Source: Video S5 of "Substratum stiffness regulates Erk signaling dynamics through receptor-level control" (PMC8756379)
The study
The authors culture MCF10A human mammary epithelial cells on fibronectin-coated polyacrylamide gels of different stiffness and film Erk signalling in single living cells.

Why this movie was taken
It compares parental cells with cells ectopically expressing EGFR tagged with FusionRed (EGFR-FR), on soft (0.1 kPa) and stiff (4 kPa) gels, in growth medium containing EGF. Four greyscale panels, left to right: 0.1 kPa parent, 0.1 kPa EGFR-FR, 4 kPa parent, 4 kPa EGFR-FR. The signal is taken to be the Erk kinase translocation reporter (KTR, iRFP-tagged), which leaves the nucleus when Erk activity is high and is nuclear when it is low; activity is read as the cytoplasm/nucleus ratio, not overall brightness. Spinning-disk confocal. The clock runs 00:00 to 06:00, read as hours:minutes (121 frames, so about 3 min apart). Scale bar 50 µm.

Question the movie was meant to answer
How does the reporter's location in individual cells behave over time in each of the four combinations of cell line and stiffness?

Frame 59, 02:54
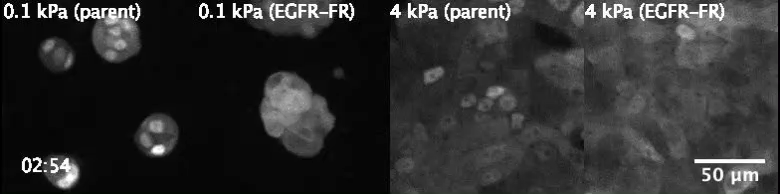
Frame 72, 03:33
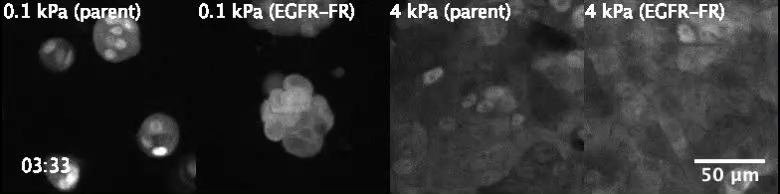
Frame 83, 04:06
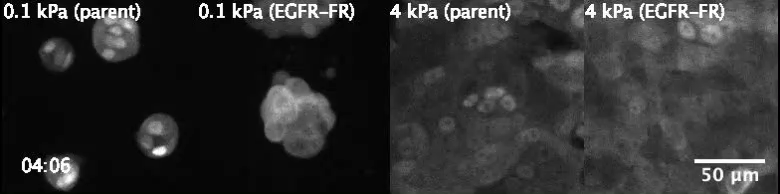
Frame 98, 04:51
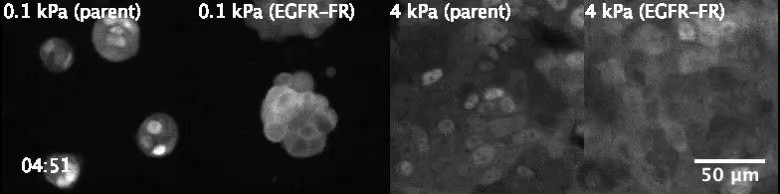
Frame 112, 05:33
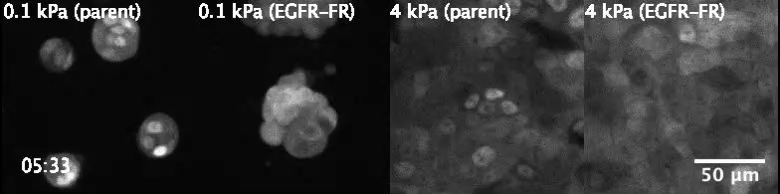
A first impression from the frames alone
Four probable mitotic entries within about three hours in one soft-gel cluster, none recognised in parental clusters. Seen: four cells lose their nuclear boundary and become even spheres (about 02:42, 03:06, 04:33, 05:30), and the one at 04:33 appears as two bodies by about 05:21. Parental clusters stay smooth, with no such rounding seen. Inference: extra EGFR may let cells pass a soft-matrix brake on the cycle, and the close timing hints at partly synchronous entry within a cluster. One cluster and no DNA label, so confidence is low to moderate.

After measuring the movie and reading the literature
Cells divide in one EGFR-rich soft-gel cluster
In a six-hour film, four of about twelve visible cells in one soft-gel cluster carrying extra EGF receptor lost their nuclear boundary and rounded up as dividing cells do, and one was seen to split; no such event was recognised in the normal-cell clusters filmed alongside, but with one cluster the cause cannot be told.

MCF10A cells on very soft gel form compact clusters with low Erk activity, and the film asks whether extra EGFR restores signalling. The first reader noticed apparent mitoses in one EGFR-FR cluster. The tests that would settle the cause (DNA label, many size-matched clusters, a vector control, MEK inhibition) cannot be run on these files, and the suggested synchrony fails: four random times fall this close 26% of the time.

The events themselves are there. In 4 of about 12 visible cells a reporter-excluding nucleus fills within two frames and the cell becomes an even sphere: core grey level 90 to 148 in A (f53-55), 74 to 113 in C (f90-92), 79 to 125 in D (f109-111), 64 to 84 in the dim B (f62-64). Only C is followed to a split, 48 minutes later. A's daughters are unresolved, D is still round at the end, and B drifts out of focus without a clean contrast drop. I read these as one near-certain, two likely and one possible mitosis. Background and saturation are clean, but neighbour nuclei were measured only around D; one later lost contrast with no rounding, so contrast loss alone is not proof. Nuclei tend to darken before filling; Erk or Cdk1 acting on the reporter could do that (PMC7615346), but the trend is close to neighbour noise.

No rounding or splitting was recognised in the parental soft panel or in three S1 clusters. This is weaker than it sounds: two of four parental clusters here are partly hidden, one nucleus fades late without rounding, and no parental mitosis was available to prove the view would catch one.

Four entries in twelve cells over six hours is an ordinary rate for a 16-20 hour cycle. The open question is why parental clusters look quiet. Restored Erk in EGFR-FR soft clusters (Fig 6) makes EGFR release plausible, and glioma work links soft-gel restraint of proliferation to EGFR (PMC4084995), though that paper also cites EGFR-transformed mammary colonies normalised by softness. Field choice or line differences are equally good: EGFR-FR soft clusters in Figs 6B and S5D are round and smooth, unlike this lumpy one.

The source paper does not report division in the text, Fig 6, Fig S5 or supplementary text examined; Figs 1-5 were not opened. Whether mitotic cells entered its Erk traces is unknown.

Verdict: mitoses in one cluster are real; EGFR as the cause is untested; synchrony is unsupported. Counting phospho-H3 or H2B divisions in many matched clusters, with MEK inhibition, would decide.

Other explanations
1. Interphase reporter change: for, a neighbour nucleus also lost contrast without rounding; against, 3-6 min completion with rounding in A, C, D and splitting in C. About 10% for A and D, under 5% for C.
2. Death or extrusion: for, D leaves the outline, B leaves the plane, no DNA label; against, no blebbing or fragments, D smooth for 30 min, C splits. About 5-10% for A and D, 20% for B.
3. Focus or movement: serious for B and for the fate of C's second body; cannot easily explain A or D, which fill within sharp surroundings.
4. Field choice, cluster size or separately made line explain the difference from parental: about 45%. For: this cluster is larger and lumpier than the parental ones, while EGFR-FR soft clusters in Fig 6B and S5D are round and smooth, so it may not be typical.
5. Missed parental mitoses: two of four clusters partly hidden, single plane, one fading nucleus, and no parental mitosis on soft gel was available as a positive control. About 15%.

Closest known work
Nearest, PMC4084995 (opened by passages): glioma cells on fibronectin polyacrylamide gels proliferate 2-3-fold less on the softest gel, and EGFR or PI3K inhibition blunts the stiffness dependence. Same: EGFR-linked restraint of proliferation on soft gel. Different: tumour cells, inhibition not added receptor, population BrdU. It also cites EGFR-transformed mammary colonies normalised by lower stiffness, which speaks against a simple release by extra EGFR. Left as new: only live images of divisions in one EGFR-FR MCF10A cluster on 0.1 kPa.
PMC4735862 (opened by passages): keratinocyte wound closure does not respond to EGF on 1 kPa; closure, not division, and no EGFR change.
PMC7615346 (opened by passages): Erk-KTR cannot read Erk after envelope breakdown and the unmodified form responds to Cdk1; explains the contrast loss; different systems.
Kim and Asthagiri 2011 is in the source's reference list; not found by search, not opened.

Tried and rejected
Step detector: dominated by moving edges; missed A in its top 14; in S1 it fired on the clock digits. Dark-core tracking: lost B and early C. Edge contrast: no clean drop for B. Synchrony: p = 0.26, dropped. Right-hand bright cap at f111-121: nucleus stays dark, not a fifth mitosis. Small paired bodies in the 4 kPa parental panel at f83-104: division undecidable, so no stiff-gel rate and no parental positive control. S2-S4 as matched controls: starved or light-driven, weak.

